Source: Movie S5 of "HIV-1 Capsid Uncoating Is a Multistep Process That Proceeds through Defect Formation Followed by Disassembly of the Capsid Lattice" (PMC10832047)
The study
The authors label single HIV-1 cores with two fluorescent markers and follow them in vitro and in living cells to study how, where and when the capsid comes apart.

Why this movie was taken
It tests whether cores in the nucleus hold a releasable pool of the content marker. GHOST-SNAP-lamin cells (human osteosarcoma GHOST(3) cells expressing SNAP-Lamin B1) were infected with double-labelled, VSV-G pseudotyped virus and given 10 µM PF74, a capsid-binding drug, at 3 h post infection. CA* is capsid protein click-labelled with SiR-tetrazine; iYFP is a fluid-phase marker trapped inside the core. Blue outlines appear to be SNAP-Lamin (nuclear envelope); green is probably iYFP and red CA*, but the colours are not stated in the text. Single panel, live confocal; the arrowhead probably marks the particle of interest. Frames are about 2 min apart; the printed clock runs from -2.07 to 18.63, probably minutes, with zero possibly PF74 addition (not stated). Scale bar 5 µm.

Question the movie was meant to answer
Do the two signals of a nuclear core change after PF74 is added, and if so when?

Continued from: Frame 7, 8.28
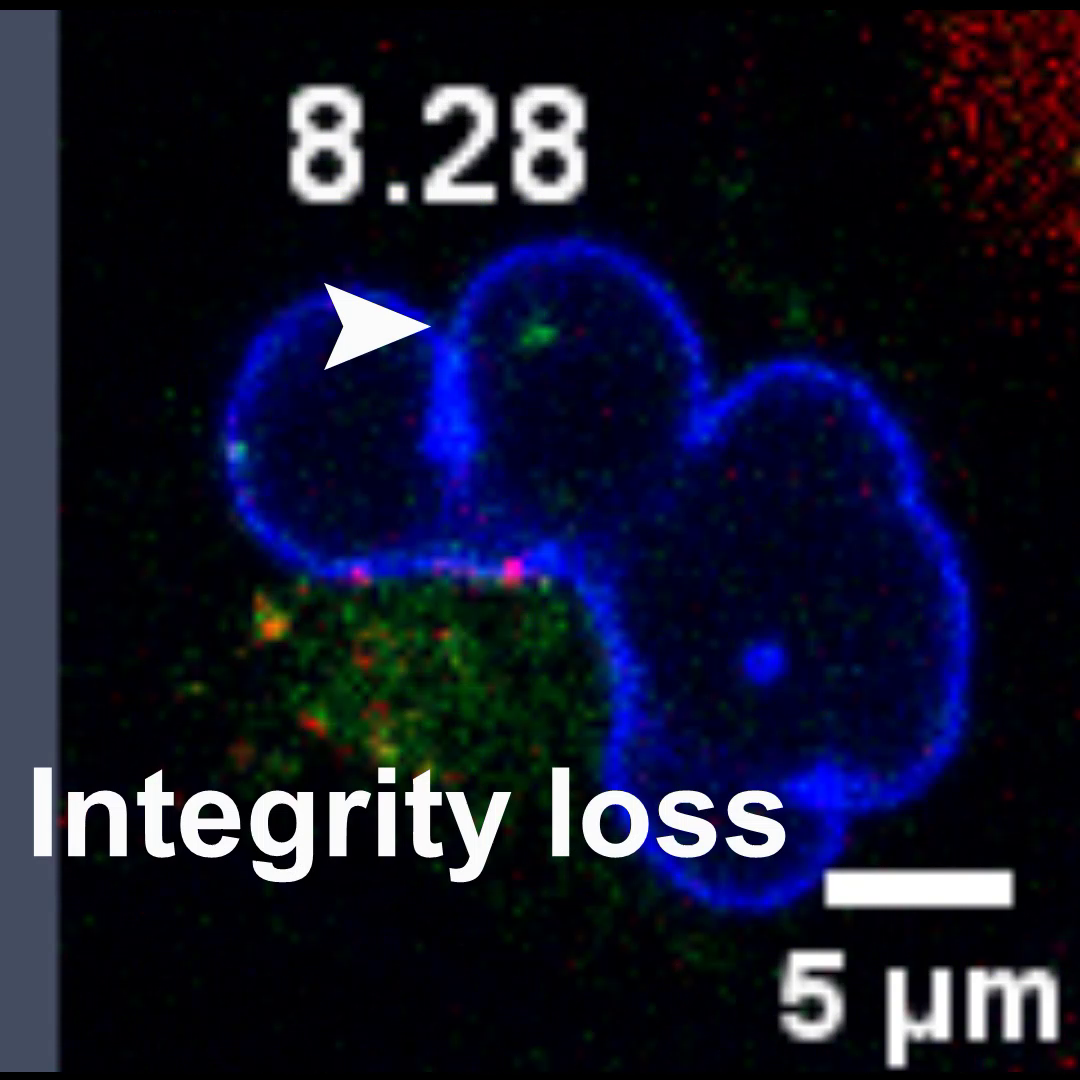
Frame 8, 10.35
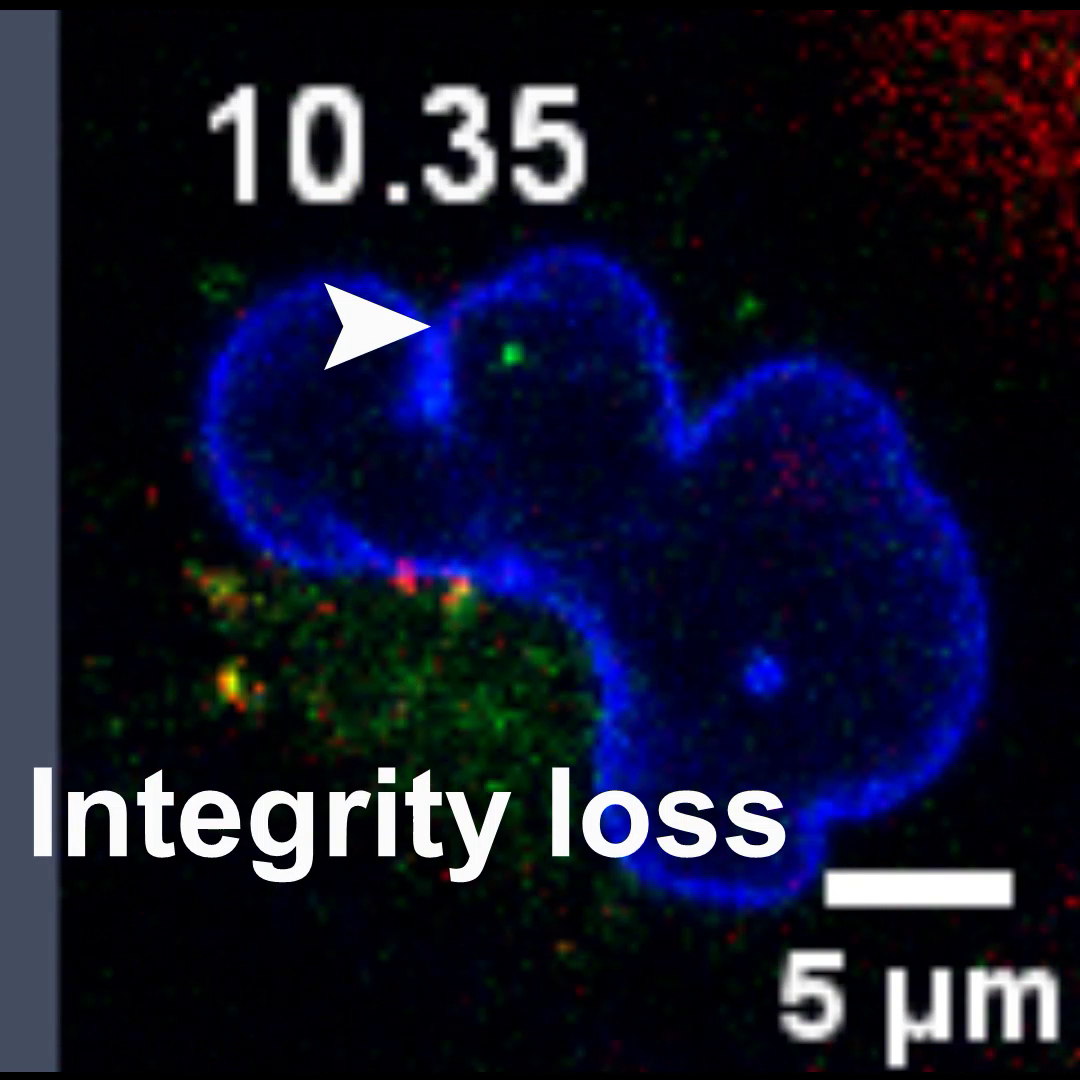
The nuclear core's change has lasted. iYFP is still at background, while CA* is again bright and compact in the same upper lobe. A sharply focused remnant makes focus loss an unlikely cause, and the dimming and spreading of CA* at 8.28 were probably blur or movement rather than dispersal.

The content has therefore left selectively while a shell stays behind. Free YFP should diffuse away within seconds, so its lasting absence beside a tight CA* spot fits a lattice that opened between 6.21 and 8.28 and has not yet been mostly dismantled. PF74 is the probable cause, and its tendency to stabilise an opened lattice in vitro could help the shell persist.

Some cytoplasmic puncta keep both markers, which argues against general bleaching; they are probably virions whose membrane holds the content even if the capsid opens. The remnant moved about 1 µm, partly with its lobe. CPSF6 may no longer be what holds it, since PF74 strips CPSF6 from nuclear capsids within minutes in other cells [PMC13223229]; crowding by chromatin could still confine it.

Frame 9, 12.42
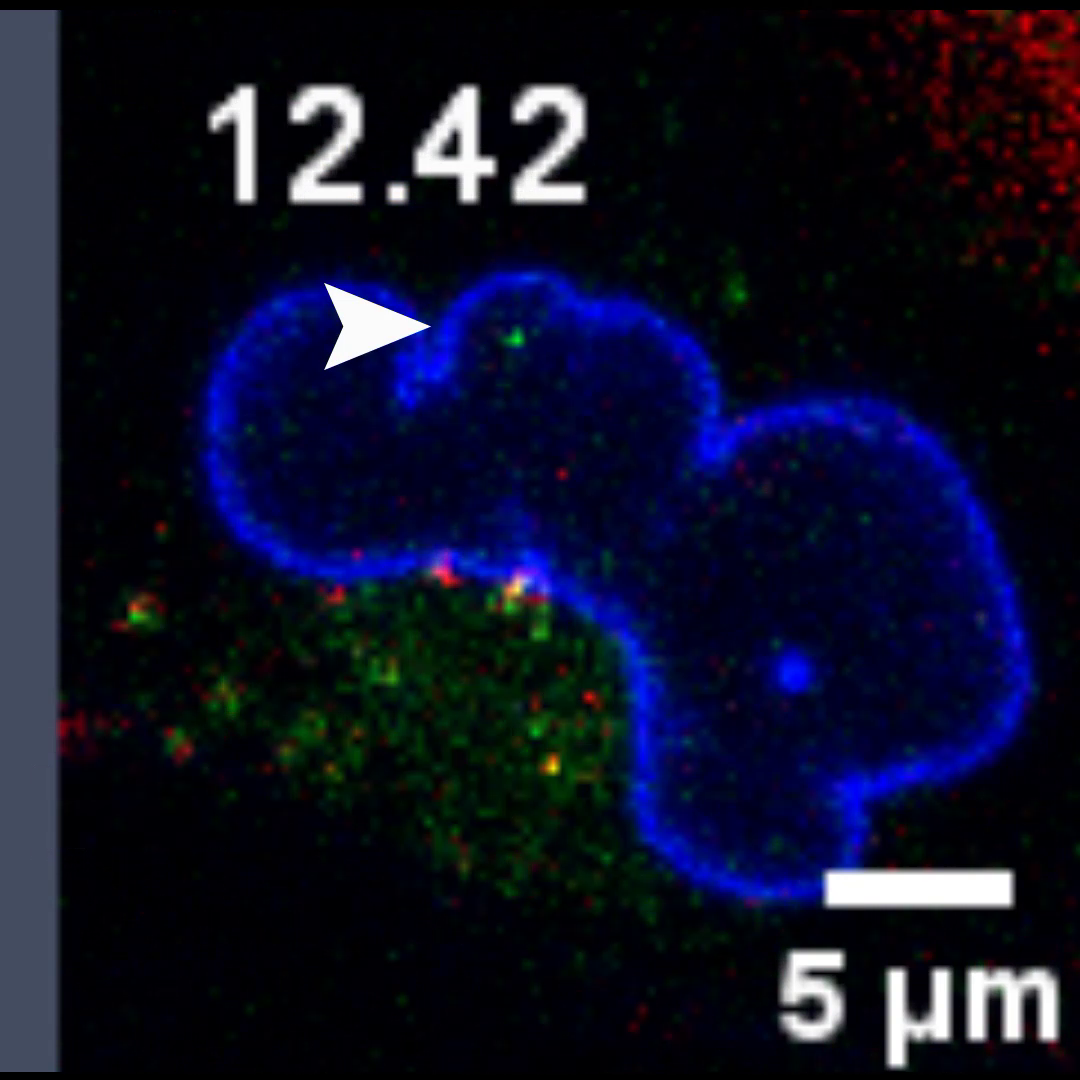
The nuclear core is still opened but not gone: a compact CA* remnant stays, while iYFP remains at background some four minutes after the change. CA* is now about half of what the sealed core carried, lower than at any earlier time, which could mean that subunits are coming off the opened lattice under PF74. One frame is not enough to be sure, because focus and noise have already moved this signal by a fifth or more. The remnant moved only about 0.5 µm, although its lobe gained a new indentation, so it still appears confined.

Two iYFP-bearing particles against the cytoplasmic side of the waist, at least one with CA* as well, moved about 1 to 1.5 µm, roughly with the envelope, and may be bound there or held in nearby endosomes. Their iYFP shows that this marker has not bleached generally. The diffuse haze in the neighbouring cell lies in the same channel as iYFP; GHOST cells carry a Tat-driven GFP reporter, whose leaky expression could appear there.

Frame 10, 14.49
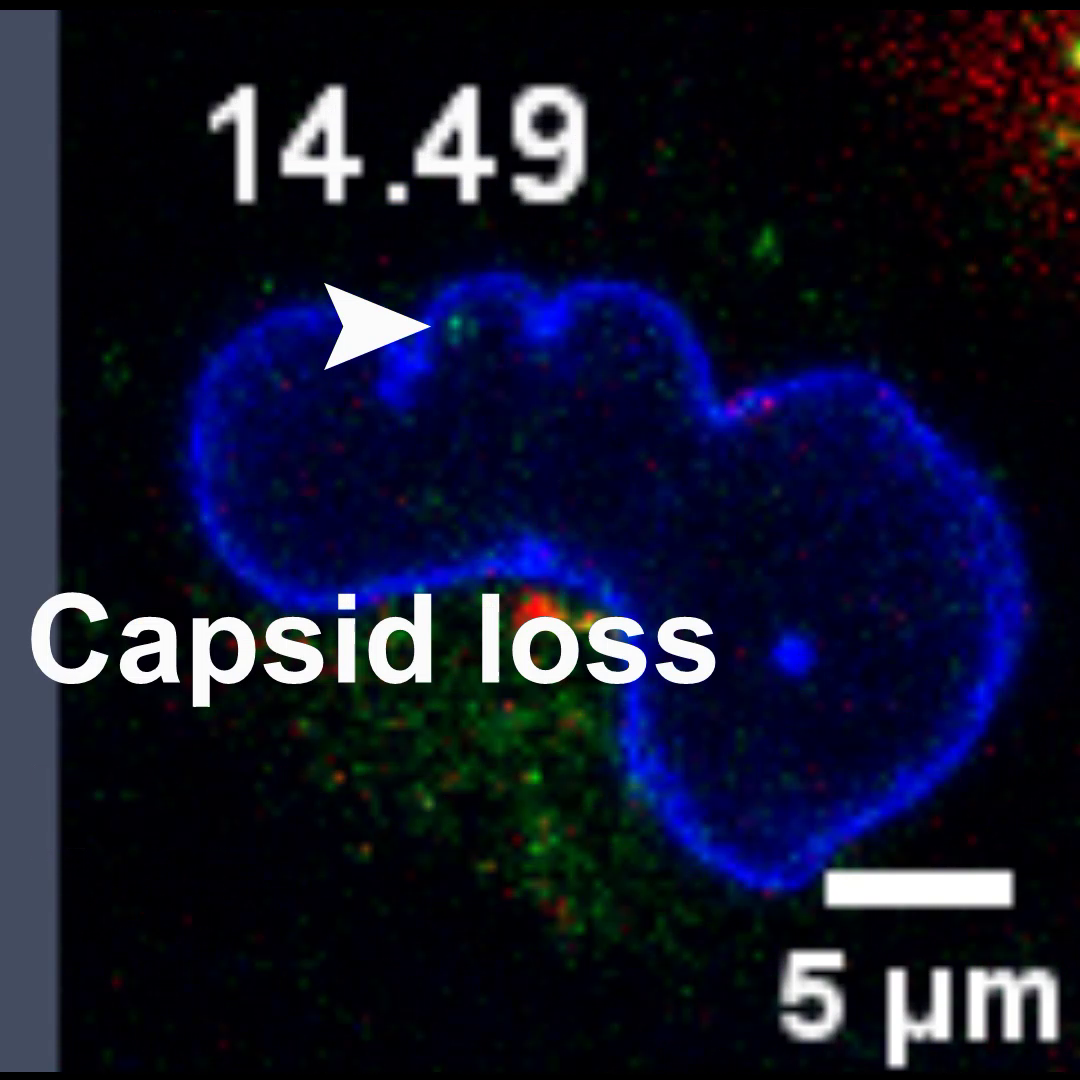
The opened nuclear core is losing its shell: CA* survives only as a weak, slightly spread spot in the same lobe, and the authors label this time point "Capsid loss". Its total CA* is about half that of the sealed core, much as at 12.42, so the fall seen then was not a passing flicker. iYFP left first and CA* is going now. About six minutes separate the two labels, as expected if a local gap empties the core while most of the lattice stands, and subunits come off later. In HeLa cells, PF74-treated cores that lost a GFP-tagged capsid signal did so within about a minute of rupture, but most kept it through ten minutes of imaging [PMC13223229], so a remnant lasting this long is not unusual.

Loss is not complete here, and only later frames can show whether it is lasting. The remnant moved about 1.6 µm, roughly 1 µm more than its lobe, and now lies near the envelope fold. Its confinement may have loosened as CA* was lost, but the lobe is also reshaping around a new indentation.

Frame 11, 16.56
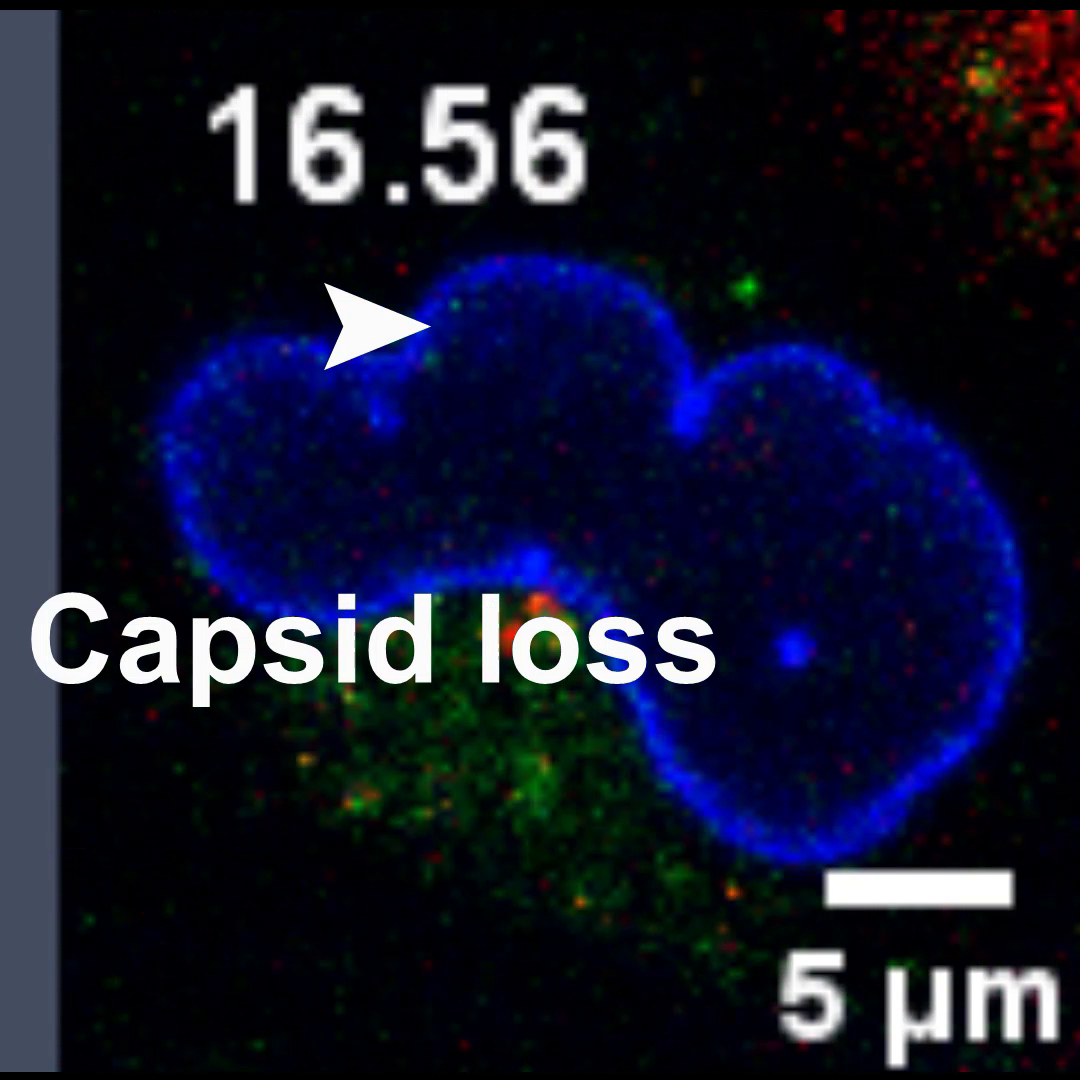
The nuclear core has now lost nearly all of its remaining shell. CA* no longer forms a distinct spot in the upper lobe, and only specks near background remain beside the envelope, none clearly the remnant, although the authors still point there. This extends the fall seen at 12.42 and 14.49, so PF74 probably let the opened lattice shed most of its subunits over several minutes, mostly within about eight minutes of iYFP escape. Any viral ribonucleoprotein left behind would be unlabelled, so its fate cannot be seen.

A CA* punctum just outside the nucleus is bright and compact, which argues against general bleaching. Focus is harder to exclude: the indentation between the two upper lobes has smoothed into one dome, the fold beside it has deepened, and the iYFP signal on the lamin there has faded too. That reshaping could have carried a faint remnant out of the section, so one more frame without it would strengthen true capsid loss.

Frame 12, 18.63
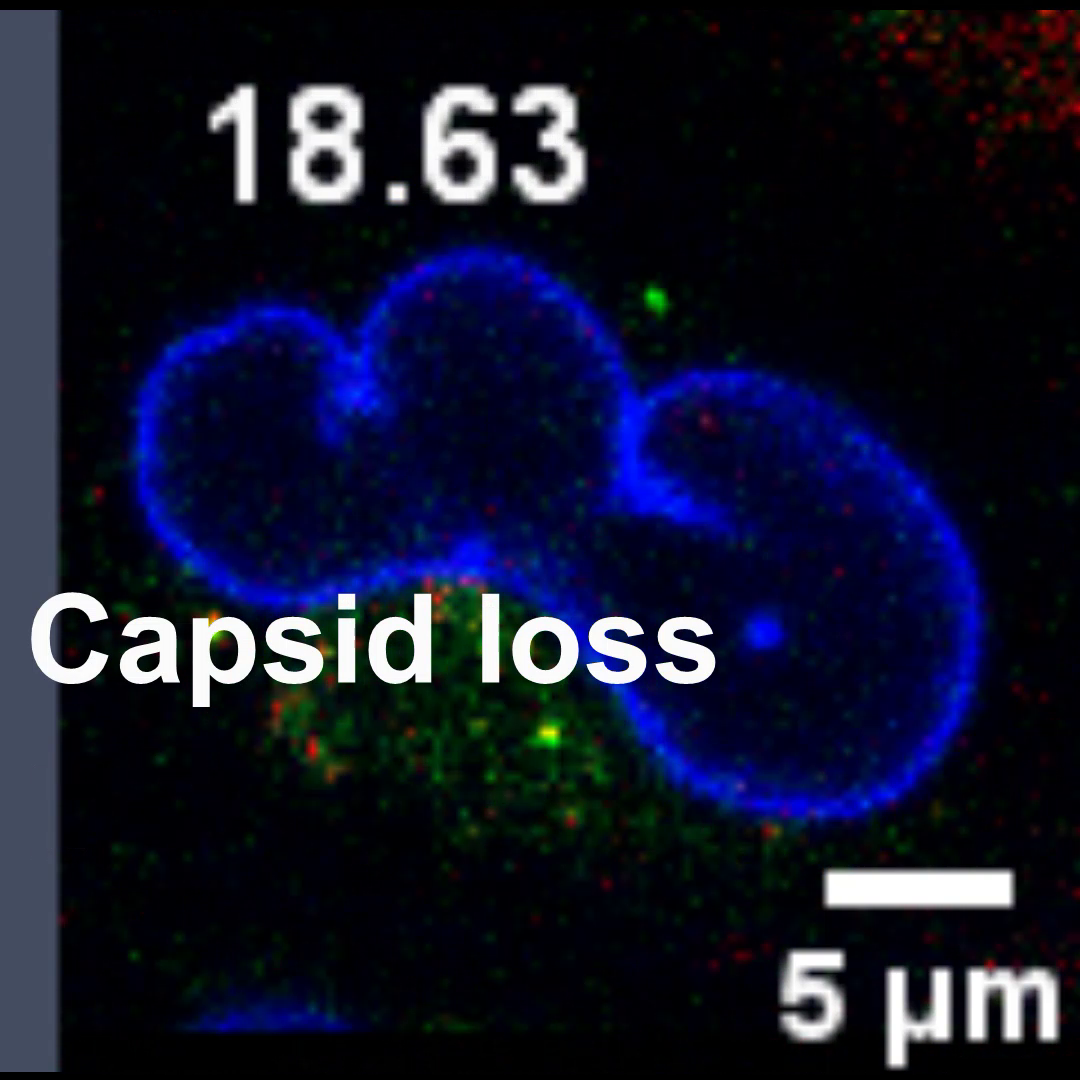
The nuclear core's capsid loss appears to have lasted: for a second time point, CA* forms no distinct spot in the lobe that held it. The few specks left are no stronger than background, and the authors no longer mark a particle. CA* remains bright in a punctum just outside the nucleus and in a double-labelled cytoplasmic punctum, so the dye is not generally bleached. The intranuclear lamin spot is still sharp, which makes a large focus shift less likely. However, the envelope folds have deepened and one now projects far into the nucleus, so a faint remnant could still lie out of section.

For this one core, the answer is therefore two steps: iYFP escaped between about 6 and 8 minutes, and CA* fell to about half by 12 and was gone by about 17. The nuclear capsid was probably closed enough to hold releasable content until PF74 opened it. In the authors' companion movie of a core for which no drug is mentioned, the same two steps occur spontaneously after hours in the nucleus, with CA* lasting about 45 minutes beyond iYFP. The order is therefore not specific to PF74, and spontaneous uncoating cannot be excluded here, although the timing soon after zero favours the drug.

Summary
HIV-1 carries its genome inside a capsid shell. CA* reports the shell and iYFP the enclosed content; the authors' companion movies show which channel is which. From -2.07 to 6.21 min, one core in the upper nuclear lobe kept both markers, so it had reached the nucleus with content still retained. At 8.28 its iYFP was at background while about 80% of its CA* stayed, labelled "Integrity loss"; at 10.35 the remnant was bright and compact, making focus loss unlikely. PF74 probably opened a gap that let iYFP diffuse out, while most of the lattice stood. CA* was about half its earlier level at 12.42 and 14.49 ("Capsid loss"), and formed no distinct spot at 16.56 and 18.63, so the opened lattice probably shed its subunits. Until 12.42 the core stayed near one place in its lobe, probably confined by chromatin; CPSF6 could have helped at first, but PF74 displaces it from nuclear capsids within minutes in other cells [PMC13223229]. The nucleus reshaped throughout.

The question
Yes, both signals of this core changed, in order. iYFP was lost between 6.21 and 8.28 min, and CA* fell to half by 12.42 and to background by 16.56, a delay of about 4 to 10 minutes. The movie answers this partly. Frames -2.07 and 4.14 show retained content, 8.28 and 12.42 show the CA* remnant alone, and 18.63 shows neither. The core therefore probably held a releasable iYFP pool. The timing agrees with rupture 4 to 8 minutes after the same dose in HeLa cells [PMC13223229]. In a companion movie with no drug mentioned, a nuclear core kept both markers for over three hours, then lost iYFP and, about 45 minutes later, CA*; PF74 may therefore hasten a sequence that also occurs spontaneously. The limits are one core here and one there, apparently one optical section of a reshaping nucleus, no matched untreated control and an unstated drug time. The iYFP step is firmer than the CA* step, where a faint remnant may have left focus.

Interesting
1. The lobes and folds of the nucleus changed within minutes, deepening by 18.63. Cytoskeletal forces or weak lamina could cause this. The nucleus was already lobed before zero, and nuclei in companion movies with no drug mentioned also fold and reshape, so PF74 is not needed for it. SNAP-Lamin expression remains a possible cause. Test with unlabelled-lamin cells, and with actin or microtubule inhibitors.

2. A lamin spot persisted inside the lower lobe, and similar spots appear in a companion movie with no drug mentioned. It could be a tubular envelope invagination seen in cross-section, a known part of the nucleoplasmic reticulum [PMC9243388], which could bring cytoplasm close to deep chromatin, or a SNAP-Lamin B1 aggregate. I cannot choose. Test with z-stacks, a membrane dye and nucleoporin staining.

3. iYFP-rich particles with little CA* lay at the nuclear waist. They could be poorly CA*-labelled cores, unfused virions held in endosomes, or incompletely matured particles, which retain a similar GFP content marker in other work [PMC3739801]. This is tentative, because the particles were not tracked reliably. Test with an endosome marker, a fusion inhibitor and a maturation control.

